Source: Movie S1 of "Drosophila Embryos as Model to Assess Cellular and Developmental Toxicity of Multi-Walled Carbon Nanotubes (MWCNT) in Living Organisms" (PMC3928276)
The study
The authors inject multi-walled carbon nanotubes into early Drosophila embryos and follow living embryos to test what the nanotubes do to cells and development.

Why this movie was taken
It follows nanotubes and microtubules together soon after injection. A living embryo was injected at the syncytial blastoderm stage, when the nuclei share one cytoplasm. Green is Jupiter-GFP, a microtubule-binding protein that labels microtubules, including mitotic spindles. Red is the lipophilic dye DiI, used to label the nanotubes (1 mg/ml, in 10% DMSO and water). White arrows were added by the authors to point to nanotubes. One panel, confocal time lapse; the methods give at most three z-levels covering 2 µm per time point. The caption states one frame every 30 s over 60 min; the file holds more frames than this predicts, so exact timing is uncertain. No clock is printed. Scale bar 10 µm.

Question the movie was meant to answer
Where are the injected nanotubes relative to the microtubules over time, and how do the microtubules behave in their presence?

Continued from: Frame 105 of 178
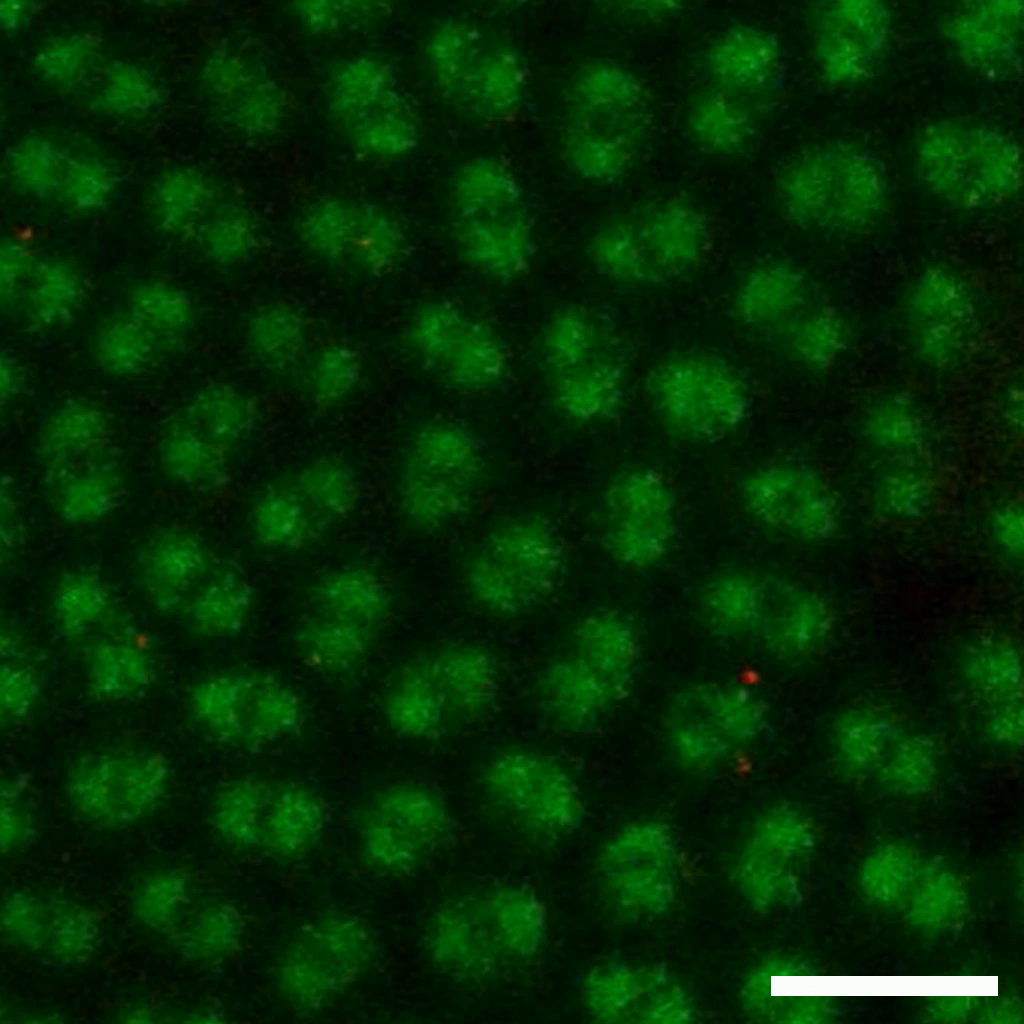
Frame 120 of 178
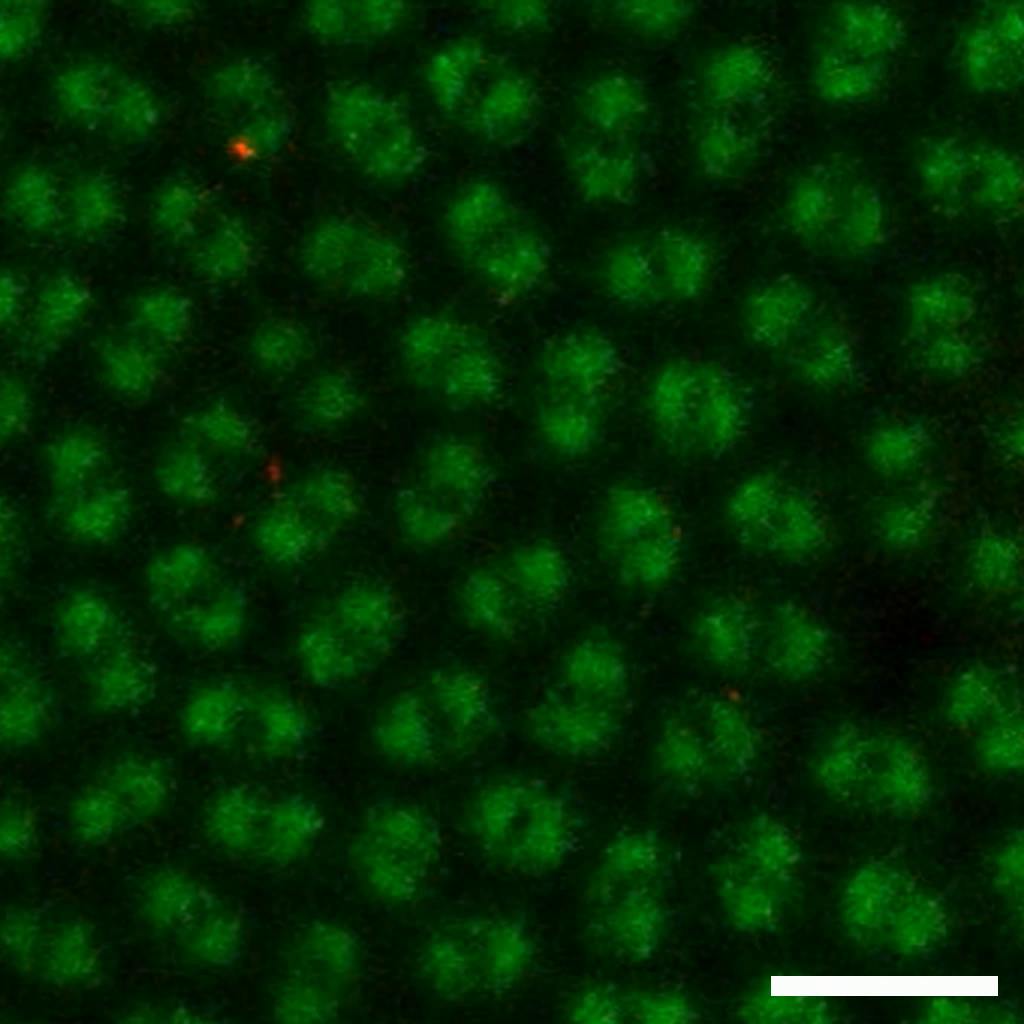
The embryo's nuclei remain in a slow interphase, with centrosome pairs opening only gradually. Several arrays that were single broad ovals now resolve into two Jupiter-GFP lobes around a dimmer centre, while typical spacing gains only about 0.2–0.3 µm. Before the last division, comparable pairs widened by micrometres in fewer frames. This slowness, together with roughly one array per 35 µm² of surface, suggests cycle 14, when fly embryos pause division and cellularise. In the same study's vehicle-injected embryo with labelled nuclei, cycle 13 nuclei each had about 50 µm² and cycle 14 nuclei about 25–30 µm². The pairs may therefore be organising microtubule baskets over their nuclei rather than new spindle poles; no membrane is labelled to settle this.

Near the deposit, one DiI particle stays at the outer margin of the same array throughout, 2–3 µm from its centre, moving with it by about 1 µm. Neighbours drift similarly, so it may just be lodged between arrays. That array's lobes separate anyway, while other DiI spots come and go.

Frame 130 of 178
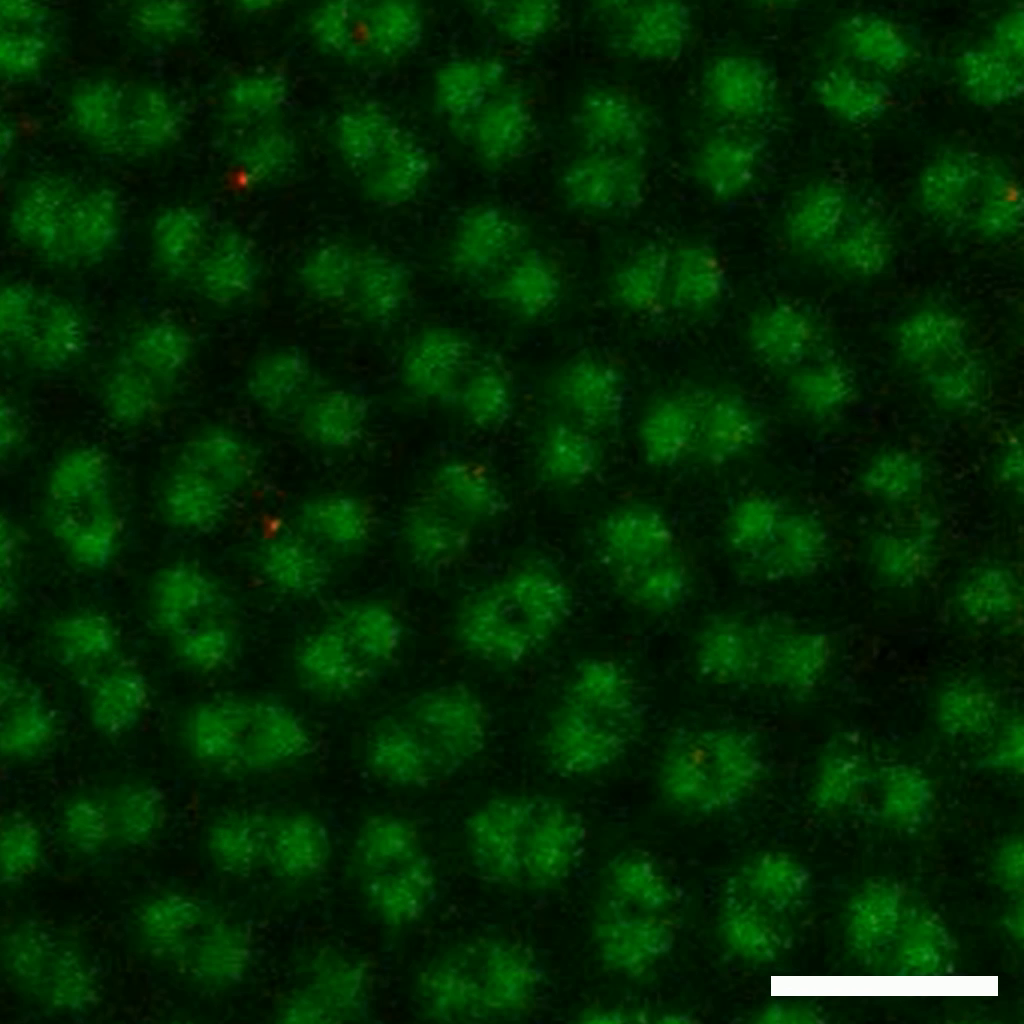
The embryo's nuclei stay in a prolonged interphase, with no spindle forming and centrosome pairs holding at a typical 2.5–3 µm. That plateau strengthens the case for cycle 14. Jupiter-GFP arrays mainly change shape: some lobes join into rings around a dark centre only about 1 µm wide, while an earlier ring opens into two lobes. This suggests microtubules from both centrosomes form a shifting cap over each nucleus; the dark centre is too small to be a whole nucleus, so it may be the gap between asters or the nuclear tip entering the section.

Near the former deposit, the DiI particle that had stayed at an array's outer margin moves inward, from about 2.4 to 0.9 µm from the array's centre, and ends beside the dark centre. This is the clearest net approach so far. It ends between the lobes, and the spot is faint for part of the way, so motor transport, movement of the microtubules around it and passage above the array all remain possible. Another particle sits at the flank of a different array, then begins to slip outward, while spots between two further arrays rearrange without a steady course. These arrays all keep their microtubules.

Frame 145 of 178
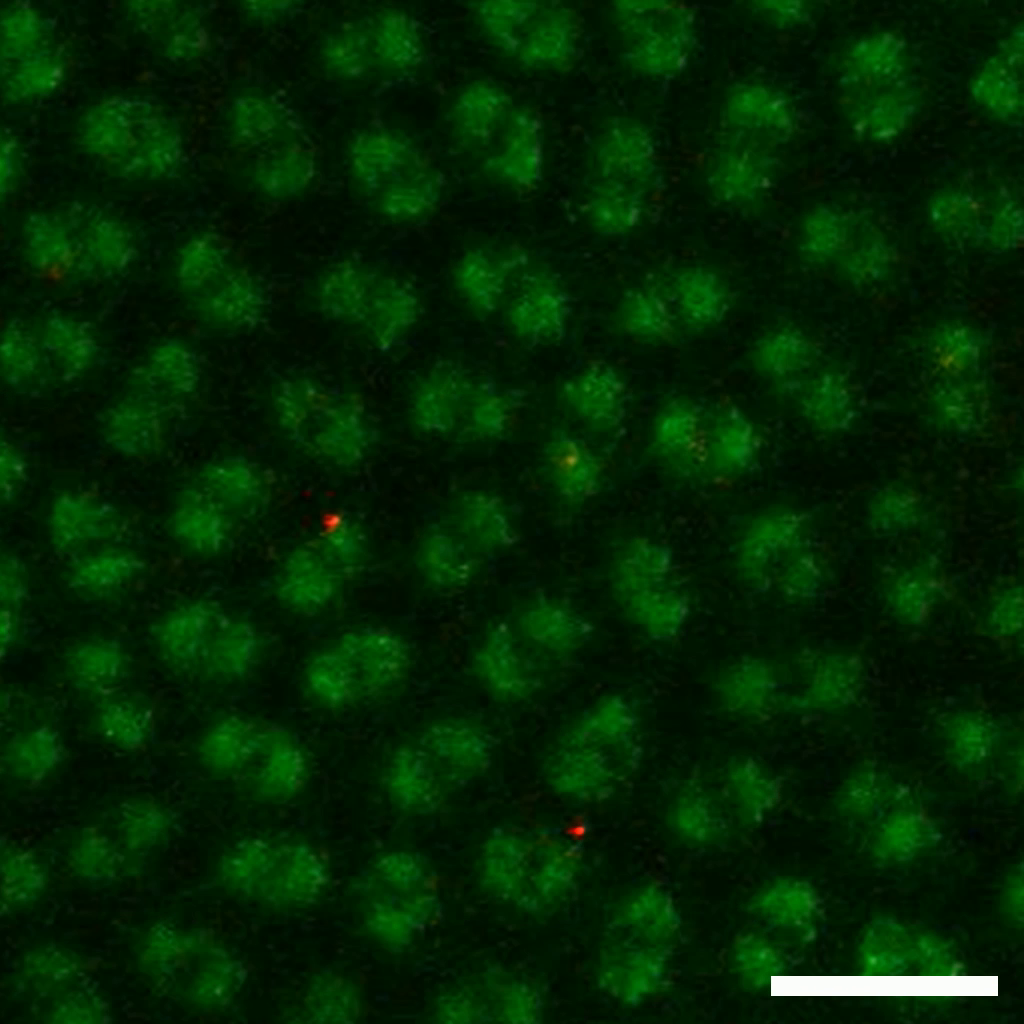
The embryo's nuclei stay in interphase, which strengthens the cycle 14 reading: about 22–28 minutes have passed since mitosis without a spindle, depending on the true frame interval. In other work, earlier syncytial interphases are much shorter, and injected embryos in the same study with labelled nuclei took about 16–19 minutes from one late syncytial mitosis to the next. Jupiter-GFP caps keep remodelling without a common direction. Several former rings open into two lobes while other arrays close into C-shapes or ovals; one already long pair widens from about 3 to 4 µm. Probably both centrosomes keep turning over microtubules around the nuclear apex while the arrays drift together by about 1 µm.

The DiI particle that moved inward stays over its array, 0.6–0.9 µm from the centre, for several frames while both drift together, then fades and is detected only intermittently as the lobes separate. Overlap this steady is compatible with a loose hold in the microtubule cap, or with lying just above it. The particle at another array's flank slips away to about 3 µm from its centre and vanishes. A third, bright spot sits on one lobe of a neighbouring array, then at its margin. Microtubules persist at all three sites, showing no gross local loss.

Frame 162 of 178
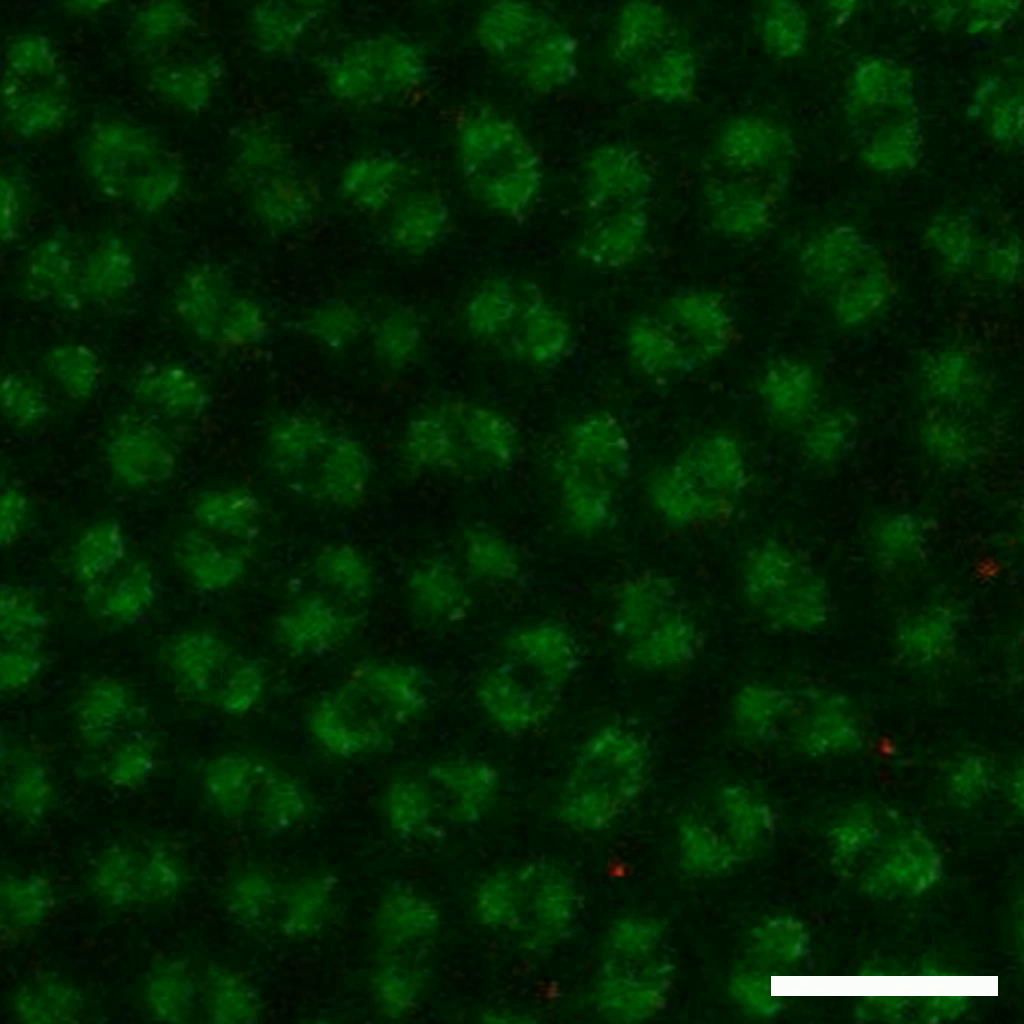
The embryo's nuclei stay in the long interphase, now about 28–35 minutes without a spindle, and more of their microtubule caps have the form of rings. Several arrays that were two-lobed or C-shaped now surround a dark centre, and one ring enlarges its centre to about 1.5–2 µm. This fits cycle 14, when microtubules enclose each nucleus like a basket; the section may be cutting closer to the nuclear tips. Other arrays shrink to a pair of faint foci, so depth probably differs between neighbours and the change is not uniform. All drift together by about 1 µm.

The DiI spot flanking one array separates into two, reappears as one farther from the array, then vanishes, which argues against lasting capture there. Another stays near an array's edge, sometimes faintly, then slips about 1.5–2 µm sideways into the gap. A third appears at an array's margin and moves outward. None heads steadily toward a centrosome, and the arrays beside them keep their microtubules.

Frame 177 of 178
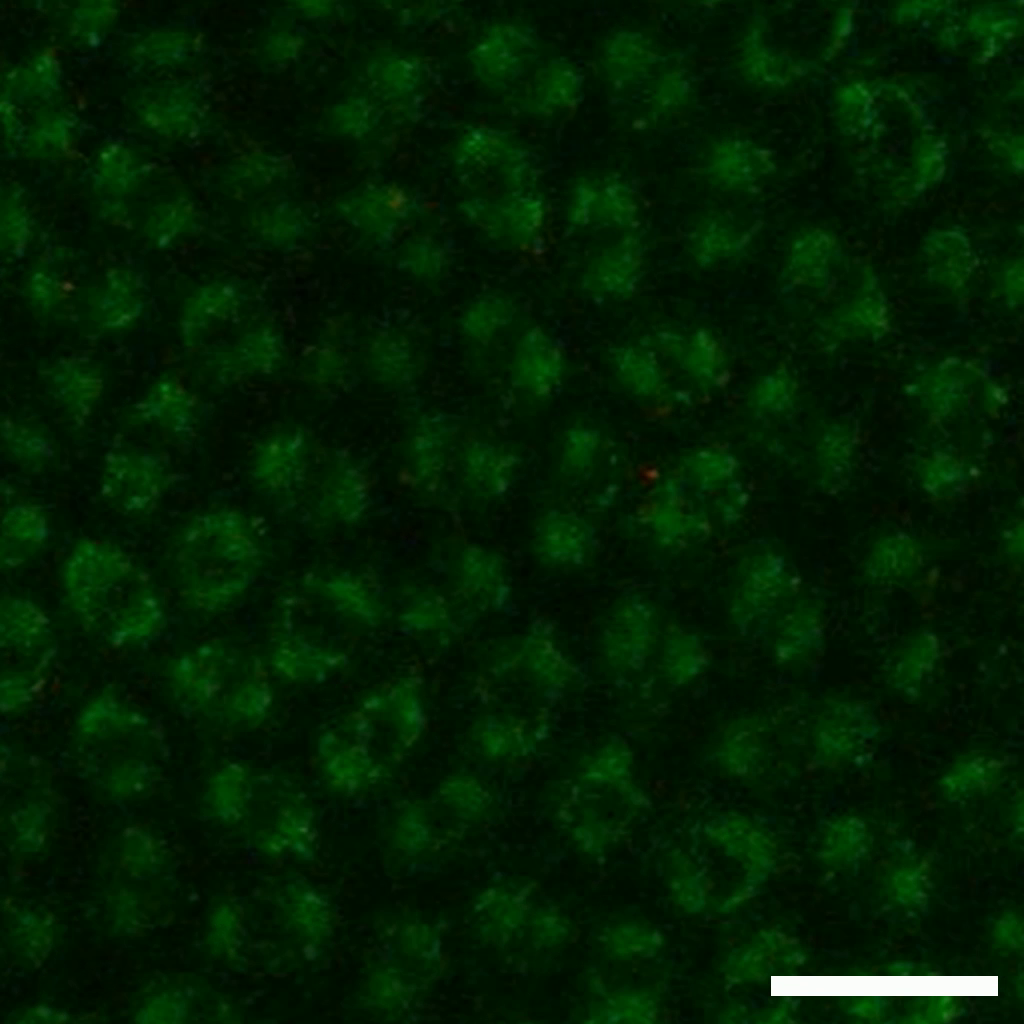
The embryo's nuclei remain in interphase, about 33–41 minutes after mitosis, and their microtubule caps are opening into wider, thinner baskets. Several pairs spread from about 3 to 4 µm, although the typical spacing rises only from about 2.7 to 3 µm, and some rings now enclose dark centres 2–3 µm wide, with only a thin Jupiter-GFP rim. The change is gradual and uneven. It fits cycle 14, with the nuclear tops probably entering the section as nuclei elongate or the focus deepens. Renewed centrosome separation could also widen pairs, but no spindle forms. Signal dims across the whole field, including around arrays without visible DiI. It had held steady through both earlier interphase stretches, so steady bleaching alone does not explain the loss; microtubules or nuclei shifting in depth fit better, and nothing points to local toxicity.

The earlier bright DiI spots vanish within a few frames. A new one appears at one array's flank and stays there through the last frames, while a smaller spot at its upper margin fades. That array loosens much as its neighbours do. Across the movie, DiI mostly lies between or beside arrays, with brief overlaps and one slow net approach to an array's centre, and microtubules complete one division without visible lasting disruption.

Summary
The embryo took its shared-cytoplasm nuclei through one near-synchronous division and into a long interphase. Timing is uncertain: one frame in six repeats its predecessor and the last is blank, leaving 148 distinct images, which span 60 min at about 24 s each, or 74 min at the stated 30 s.

From frames 1 to 43 (to about 14–18 min), duplicated centrosomes moved from a median of about 3 to 6 µm apart around nuclei that excluded microtubules. Spindles assembled around frames 45–52 (15–22 min), in a wave from the far side toward the DiI deposit, then stretched to 10–15 µm. By frame 69 (23–29 min), midzone bundles and new asters marked telophase. By frame 79 (27–33 min), each former pole carried an interphase aster.

Jupiter-GFP arrays were about twice as dense by frame 105 as in frame 43, about one per 35 µm². Centrosomes then split slowly to a typical 2.5–3 µm, and microtubules formed shifting caps and rings that widened by frame 177 (60–74 min), with no new spindle for 33–41 min. This is probably cycle 14: in the study's injected embryos with labelled nuclei, density before the last syncytial mitosis was about 50–60 µm² per nucleus and afterwards about 25–35. Membranes and chromosomes are unlabelled here.

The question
The movie answers this partly. Discrete DiI particles lay mostly between or beside microtubule arrays (frames 1, 43, 105, 177). Some overlapped asters or stayed at their flanks for several frames (33–40, 90–120, 174–177), and one overlapped fibres of a forming aster (70–74). One moved from about 2.4 to 0.7 µm from an array's centre and stayed there briefly (121–136), ending between the lobes; none was seen travelling steadily to a centrosome. Drift explained some particle motion, but not jumps of about 2 µm.

Microtubules separated poles, built and dismantled spindles, and regrew asters (1–79), including beside the diffuse deposit, so gross disruption is not visible. In cultured human airway cells, by contrast, multi-walled nanotubes disrupted centrosomes and spindles (PMC3923549). Binding, subtle damage and later toxicity remain open: the section is thin, particles leave it, DiI can label lipids without nanotubes, and no uninjected or DiI-only embryo with labelled microtubules was compared.

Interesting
Mitosis ran toward the deposit (frames 45–79), but nuclei well to either side of it, equally far along the wave, were as late or later. The study's vehicle-only embryo (Movie S5) also divided in a wave, at a similar speed of roughly 20 µm/min. A natural wave, carried by Cdk1 or by mechanical signals (PMC3813724), is therefore likelier than local slowing. A Cdk1 sensor with injections at different sites would test it.

Jupiter-GFP dimmed across many spindles before returning as crisp fibres (52–66), and total signal in the section fell by about a third before recovering. Spindles probably moved below the section; loss of Jupiter from microtubules is also possible. I am confident of the pattern, less so of the mechanism. Deep z-stacks with labelled tubulin and Jupiter would separate them.

The diffuse DiI faded by frame 105, leaving the field's largest array-free gap near its former position (radius about 6 µm at frames 79–94, against at most about 5 elsewhere), which had closed by frame 145. Damaged nuclei can sink inward in fly embryos (PMC3154958), but neighbours may simply have spread or arrays lain out of focus. Confidence is low, at the field's edge. Histone imaging through depth, with directly tagged nanotubes and vehicle controls, would show whether nuclei were lost.

